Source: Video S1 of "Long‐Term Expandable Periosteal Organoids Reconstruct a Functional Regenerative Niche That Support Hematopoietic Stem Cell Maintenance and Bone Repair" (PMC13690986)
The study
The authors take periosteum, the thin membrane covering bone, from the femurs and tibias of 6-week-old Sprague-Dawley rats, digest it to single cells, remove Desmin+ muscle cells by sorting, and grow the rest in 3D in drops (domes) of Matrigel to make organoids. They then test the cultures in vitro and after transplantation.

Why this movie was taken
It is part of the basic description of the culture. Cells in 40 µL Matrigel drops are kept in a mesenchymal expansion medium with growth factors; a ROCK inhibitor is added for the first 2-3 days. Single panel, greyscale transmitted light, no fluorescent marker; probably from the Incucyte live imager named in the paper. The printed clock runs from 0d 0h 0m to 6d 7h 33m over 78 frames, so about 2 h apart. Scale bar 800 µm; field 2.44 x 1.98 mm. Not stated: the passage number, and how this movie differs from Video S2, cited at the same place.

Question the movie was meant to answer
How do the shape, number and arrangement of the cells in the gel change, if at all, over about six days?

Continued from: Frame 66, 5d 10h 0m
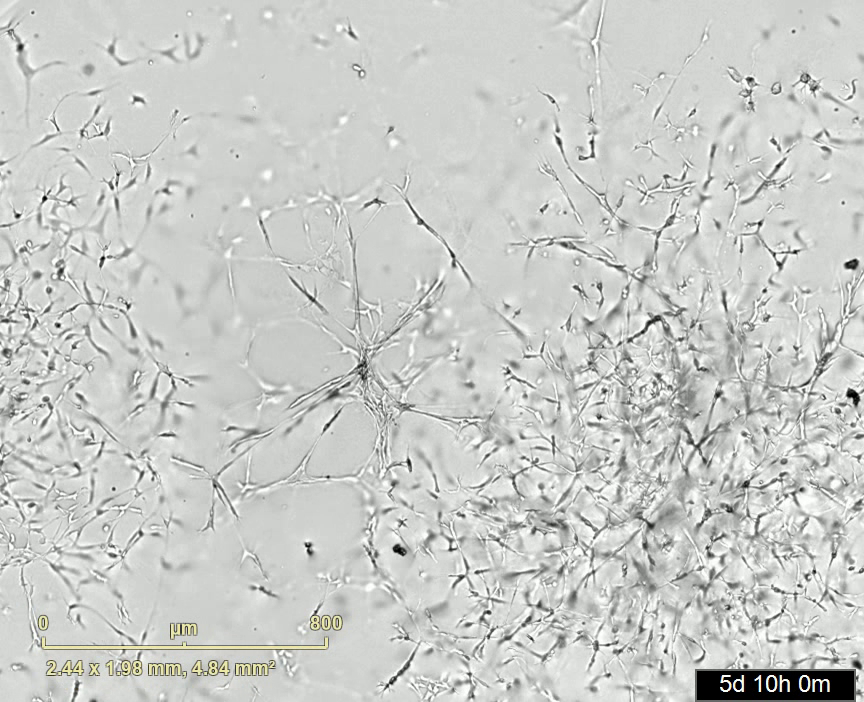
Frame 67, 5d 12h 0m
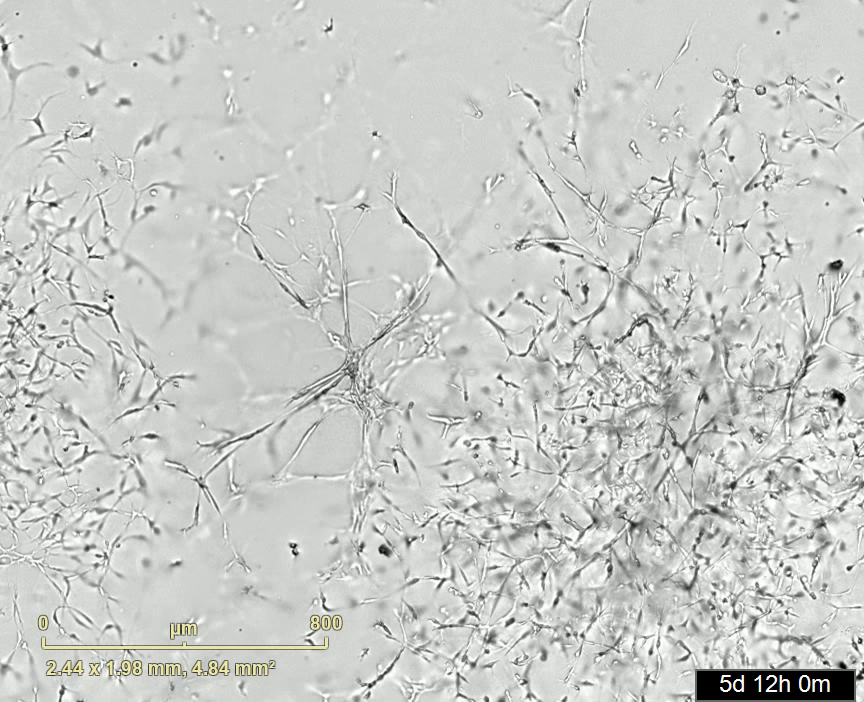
The periosteal network is swapping weak links while its anchored points hold. Once a leftward shift of about 40 µm is allowed for, the star's core, most main arms and the bridge node stay put. Other connections are less secure: the arm reaching from the core toward the mesh now reads as a stub and a separate short spindle cell, and the curved side arm below the core no longer reaches the bridge region. Cells may have let go of one another and crawled apart, but thin processes leaving focus could look the same. The arch I described above the star no longer reads as a link, so it was probably cells overlapping in projection.

The strand beneath the core sharpens, mainly through refocusing. In the mesh, the X crossing and far-right branched link persist while spindle cells around them rearrange. Two strands below the X again meet at the point they reached at 5d 7h, so the break at 5d 10h was probably defocus and this is a lasting junction. The left colony goes on filling, so cells are probably still being added there.

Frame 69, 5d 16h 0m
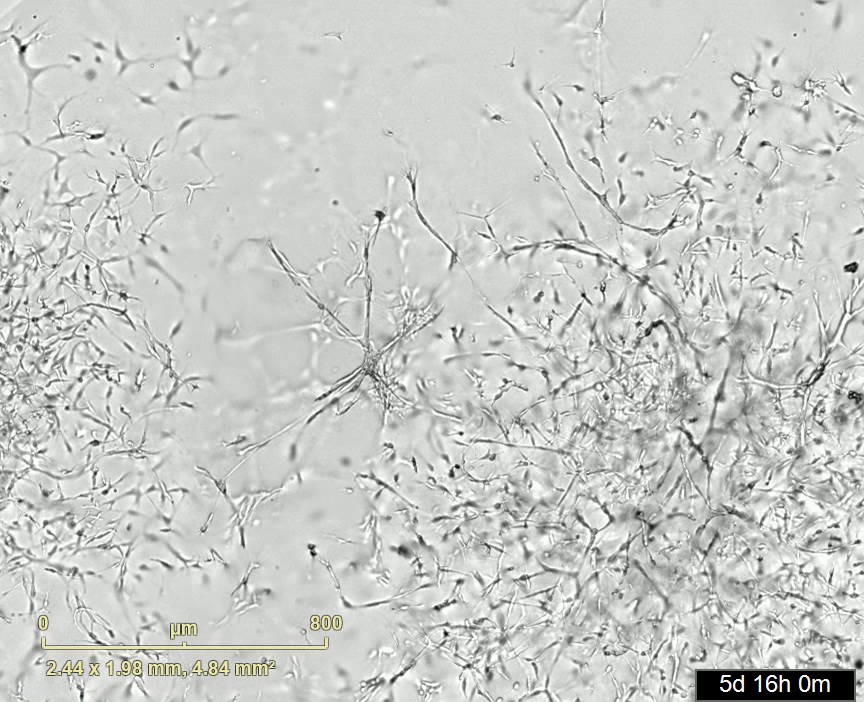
The network is pulling loose cells into longer cables while its anchored points stay fixed. Once a rightward shift of about 50 µm is allowed for, the star's core and main arms hold position, and the upper-left arm now reads as an unbroken, straight line to the core, as expected if its cells are joined and under tension. At the mesh's upper edge, spindle cells align into a smooth, curved cable roughly 500 µm long that strengthens through the interval, probably by end-to-end crawling and traction.

At the X crossing, the upper-right strand no longer clearly meets the other. They may have let go, but the change of focus could also hide the join, and the crossing's centre has not moved. The convergence point below it persists, now with one dark strand running down to it without a gap, supporting a real contact. The bridge node gains spindle cells on its side facing the mesh. The strand beneath the star fades, mostly through defocus, so its loss is uncertain. The left colony keeps packing in more spindle cells.

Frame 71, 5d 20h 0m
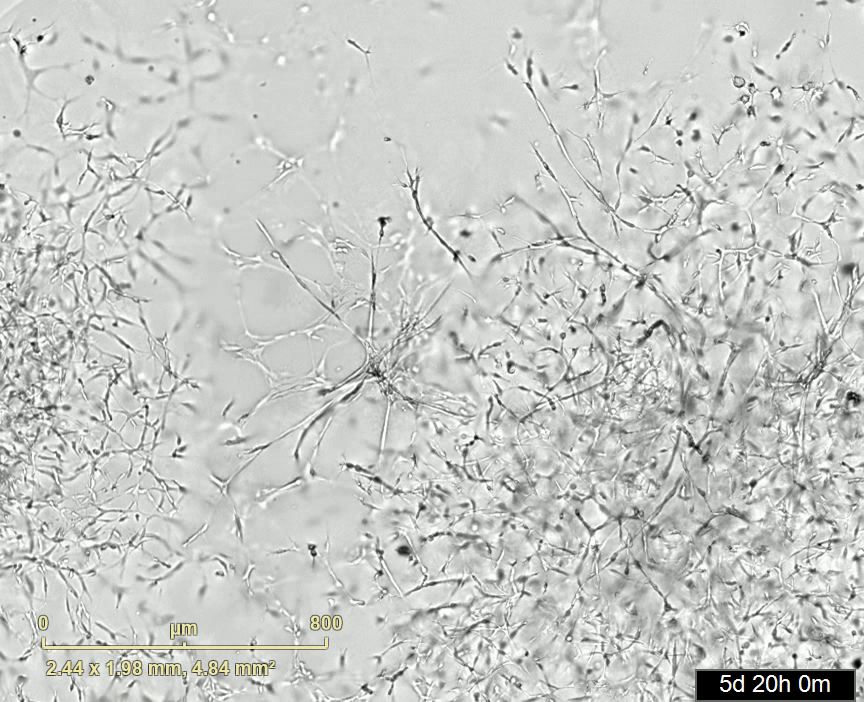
The star-shaped colony now shows a second tier of branches, while the mesh keeps its junctions. On the side facing the left colony, the star's processes form open loops of joined cells; pale, defocused versions already lay there at 5d 16h, so most of this is refocusing and shows the star's depth rather than four hours of growth. Below the core, a curved arm now runs down to the bridge node's mesh-facing branch. Isolated bodies marked its path earlier, so cells may have crawled into line and joined, though focus helps here too.

At the mesh's upper edge, a straighter strand that has flanked the smooth cable since 5d 6h now meets it as a fork, by renewed contact or refocusing. The X crossing again shows an arm on its right side, so the junction probably never let go. A small closed loop and the strands below the crossing persist, whereas the far-right link's leftward branch is no longer visible, by detachment or defocus. At the field's edge the left colony is packed into a dense layer. Cover by cells is still rising, but overlap prevents a count.

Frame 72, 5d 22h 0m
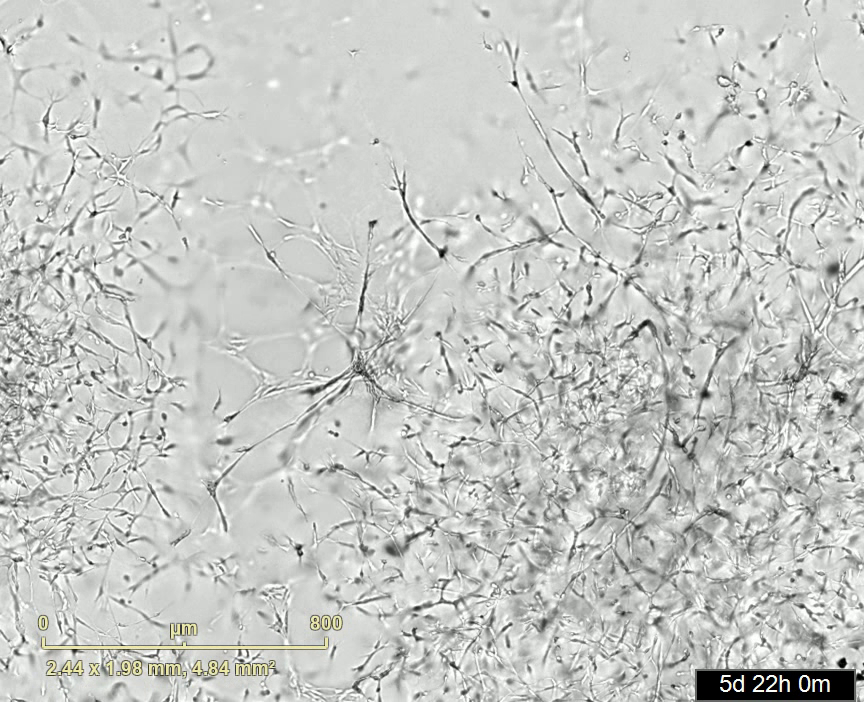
The network mostly keeps its anchored framework, and this interval clarifies which cables are continuous in depth. Allowing for a leftward field shift of about 45 µm and a new focal plane, the star's core stays put and its lower-left arm now runs nearly straight and unbroken for over 500 µm to the bridge node. A real cell-cell or matrix attachment under tension would explain this, and it supports a lasting bridge.

In the mesh, the dark bent strand now continues downward as a smooth cable of roughly 400 µm, while a neighbouring strand reaches toward the forked node below. Blurred segments already marked much of the first path, so these are probably deeper cables coming into focus rather than two hours of growth. Small spindle cells shift around them, compatible with crawling.

The star's side loops, its upper-left arm and the curved arm below its core fade mainly through defocus, so detachment cannot be inferred, nor can net proliferation.

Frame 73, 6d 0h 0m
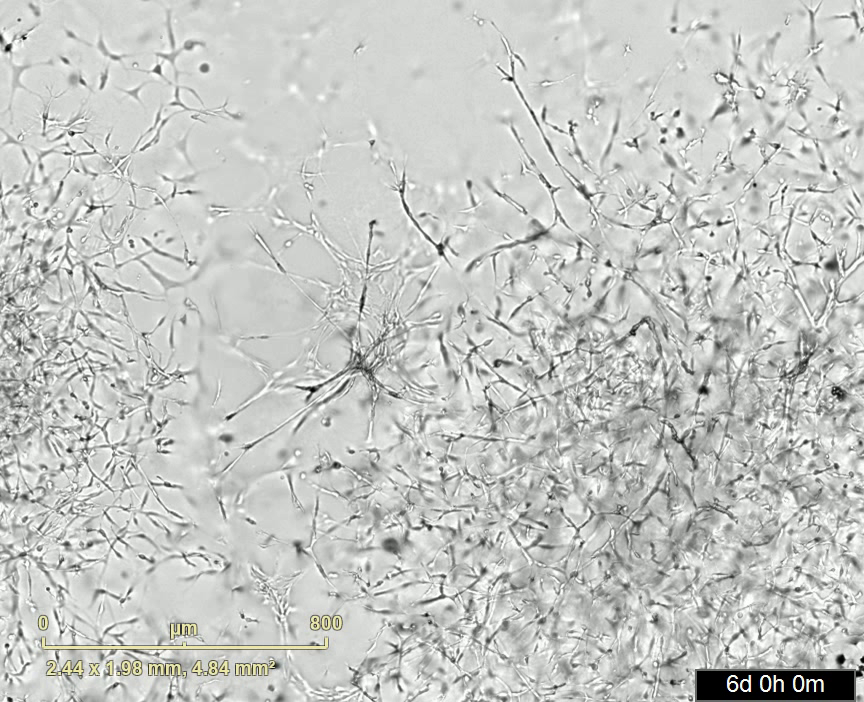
The network keeps its anchored framework and shows more of how its cables are built. Little field shift is needed to align the two frames, and the star's core and main arms stay put. Its upper side loops, faded two hours ago, sharpen again as joined spindle cells, which supports reading that fading as defocus. The lower-left arm holds its line, but the bridge node blurs, so its attachment cannot be rechecked.

In the mesh, the bent strand now resolves into separate cell bodies joined end to end, showing that such a cable is a file of cells; its lower course fades, probably by defocus. The forked node's lower stem is distinct again and seems to meet the strand below, as it did at 5d 16h, so this looks like a lasting attachment rather than a new one. At the left colony's upper edge, a curved process no longer closes into a loop, by retraction or defocus. The same colony is now so crowded at the field's edge that single cells are hard to tell apart, probably through continued division there or just outside the view.

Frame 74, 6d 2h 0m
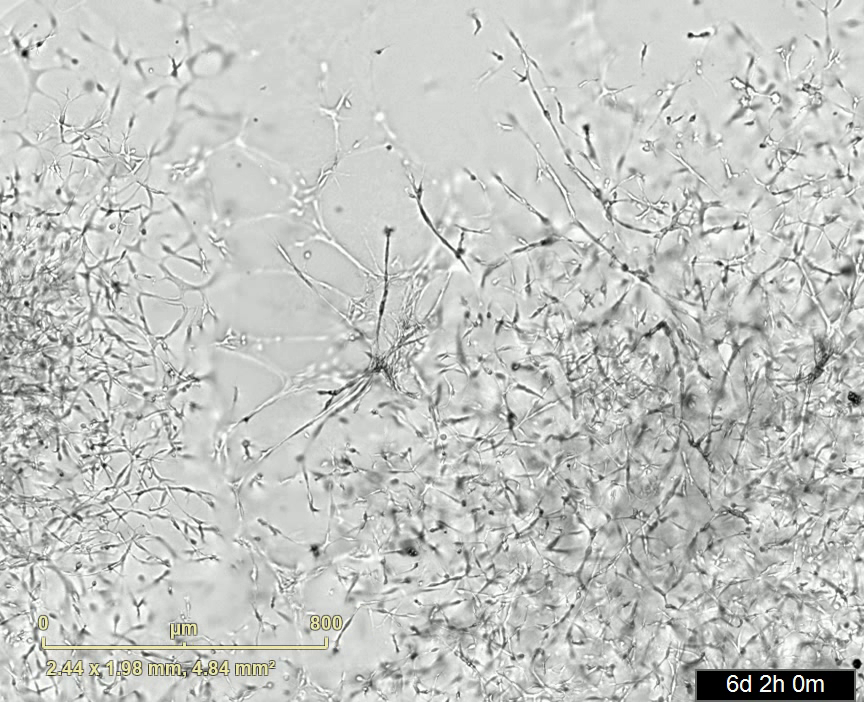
The network holds its anchored framework, and a new focal plane shows more of the links within and between colonies. Once a rightward shift of about 45 µm is allowed for, the star's core, upright arm and straight lower-left arms largely hold their positions, as expected for cables held by stable attachments. Above the star, joined cells now trace a branching chain from its side loops to the upper edge of the left colony, possibly a second bridge. Pale bodies already dotted that route, so most of this is refocusing, and contact is unproven.

In the mesh, the bent strand again reads as a nearly continuous line down to the level of the forked node, so its fading two hours ago was probably defocus. The fork itself persists; a neighbouring strand, rather than the fork's own stem, is now the one seen to meet the strand below, so that point probably gathers several files of cells. Lower down, a V-shaped junction of spindle cells sharpens, through refocusing or cells aligning under traction. The left colony grows denser still at the field's edge.

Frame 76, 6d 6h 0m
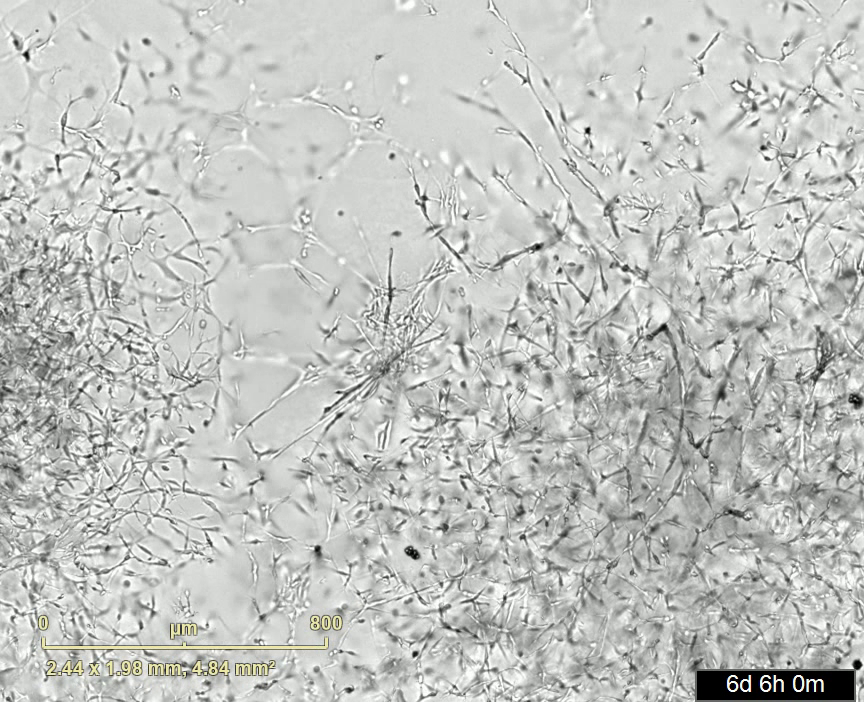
The network holds its framework while one of its longest cables becomes clearer. In the mesh, the bent strand now runs as a smooth arc of joined spindle cells for 400-500 µm, passing beside the forked node, which still stands, and lining up with a further segment that curves back toward the star's side. Parts of this course were visible at 6d 2h, and refocusing accounts for much of the change, but cells crawling end to end under traction may have closed gaps. The V-shaped junction no longer reads clearly, through defocus or rearrangement.

The star's core and lower-left arms stay put, but its upright arm is getting shorter: it ends about 50 µm lower, some 335 µm from the core, with the dark knob that had capped it left behind beyond the tip. The leading cell has probably let go while the rest drew back. Above it, an arching chain of joined cells sharpens between the left colony's side and the mesh, supporting a possible bridge without proving contact. Spindle cells also fill more of the gap below the bridge node, compatible with inward migration or division, though overlap prevents a count.

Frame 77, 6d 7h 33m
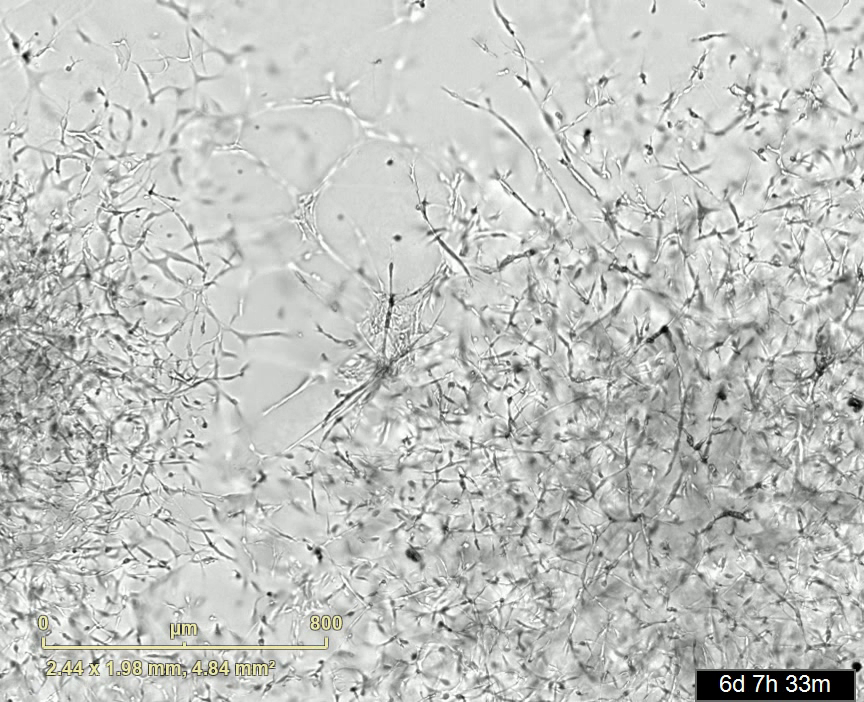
The colonies are closing in on the star, and the star itself is drawing in. Its upright arm shortens again, to about 300 µm, in focus and with its former cap still stranded beyond the tip, so retraction is more likely than defocus. The outer lower-left arm also ends about 100 µm short of its former reach. Since 4d 18h the core has moved about 80 µm toward the mesh, perhaps hauled by cells pulling on shared gel. Above the star, joined cells trace an almost closed loop several hundred micrometres wide, with a chain running down toward the core. Paler versions already lay there, so this is mostly refocusing, but it strengthens the case for a real multicellular link.

In the mesh, the bent strand keeps its course for about 400 µm, then tapers beside a separate segment. Below, a straight strand meets others at a sharper node, perhaps aligned by traction. The left colony is now a dense mass at the field's edge.

Over six days, a responsive subset has gone from round, isolated cells to dense, branched, partly linked colonies. Division probably supplied most cells; their identity remains unknown without markers.

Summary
Periosteal cells begin as isolated round bodies in Matrigel (0d 0h). A minority spread by 20 h, and more become spindle-shaped or branched by 1d 16h. Protrusion is probably actin-driven, with integrins gripping laminin. From about 2d 12h, responders migrate and form small groups, and by 3d 7h their probable descendants make loosely linked, branched colonies; one isolated cell, or overlapping pair, becomes about six bodies between 2d 12h and 3d 7h. By 4d 4h, a star colony spans about 700 µm around a dense core, one arm having advanced at about 30 µm an hour, and a mesh exceeds 1 mm. The share of the field occupied by cell outlines rises from about 10% at 4d 4h to 28% at 5d 7h and 46% at 6d 7h, too large and steady a gain for focus alone, so division probably supplies most of it, with migration adding some.

Later the colonies spread toward one another while weaker links change. The star does not keep growing: from about 5d 12h several arms shorten or are lost, and its core shifts about 140 µm toward the mesh between 3d 22h and 6d 7h. By 6d 7h 33m, dense populations fill both sides and the gap around the star has narrowed. Several links remain unproven in projection.

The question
The movie answers clearly that shape, number and arrangement all change. Cells go from round (0d 0h) to spindle-shaped and branched (from 20 h, common by 1d 16h among responders). They go from scattered to branched colonies (3d 7h 33m, 4d 4h), then to crowded, partly linked networks rather than compact spheres (5d 7h 33m to 6d 7h 33m). The field becomes steadily fuller through to the end.

The answer is partial for mechanism. Single-plane transmitted light cannot give an exact count, separate division from migration, prove every contact or identify cells. It shows one sparse field only, with no test of differentiation. In the companion movie, a whole, much more densely seeded drop first fills with a similar network, then shrinks from about day 5 to roughly half its diameter by 7d 18h; no such collapse is seen in this field by 6d 7h. In collagen gels, mesenchymal stromal cells also contract their matrix after a lag that shortens as cell density rises (PMC6629071).

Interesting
1. Founders behave differently. The star extends long, cohesive arms from one core, while the left colony first scatters as loose spindle cells and only later packs densely. They could be different cell types, including endothelial cells or pericytes that escaped Desmin sorting, or one type in different local gel. The difference is fairly certain; its cause is not. Multicolour lineage labelling with staining for CD31, PDGFRβ and periosteal progenitor markers would test this.

2. Few cells respond early, and the star's founder stays compact, with only brief short processes, until about 2d 6h. Many round bodies remain inert into day 4. Progenitors may be rare, or many cells may be damaged or quiescent. I am confident of the unevenness, not the cause. Viability dyes, EdU and single-cell seeding would separate these.

3. The star's arms stay straight for hours, then its upright arm falls from about 440 µm (5d 16h) to 300 µm (6d 7h) as the core moves toward the mesh, while most inert bodies move about 50 µm or less. The shift is fairly certain. Traction by the crowded mesh on the gel is a plausible cause, held with low to moderate confidence, because cells crawling as a group could look similar. Laser cutting, bead displacement and myosin inhibition would test it.

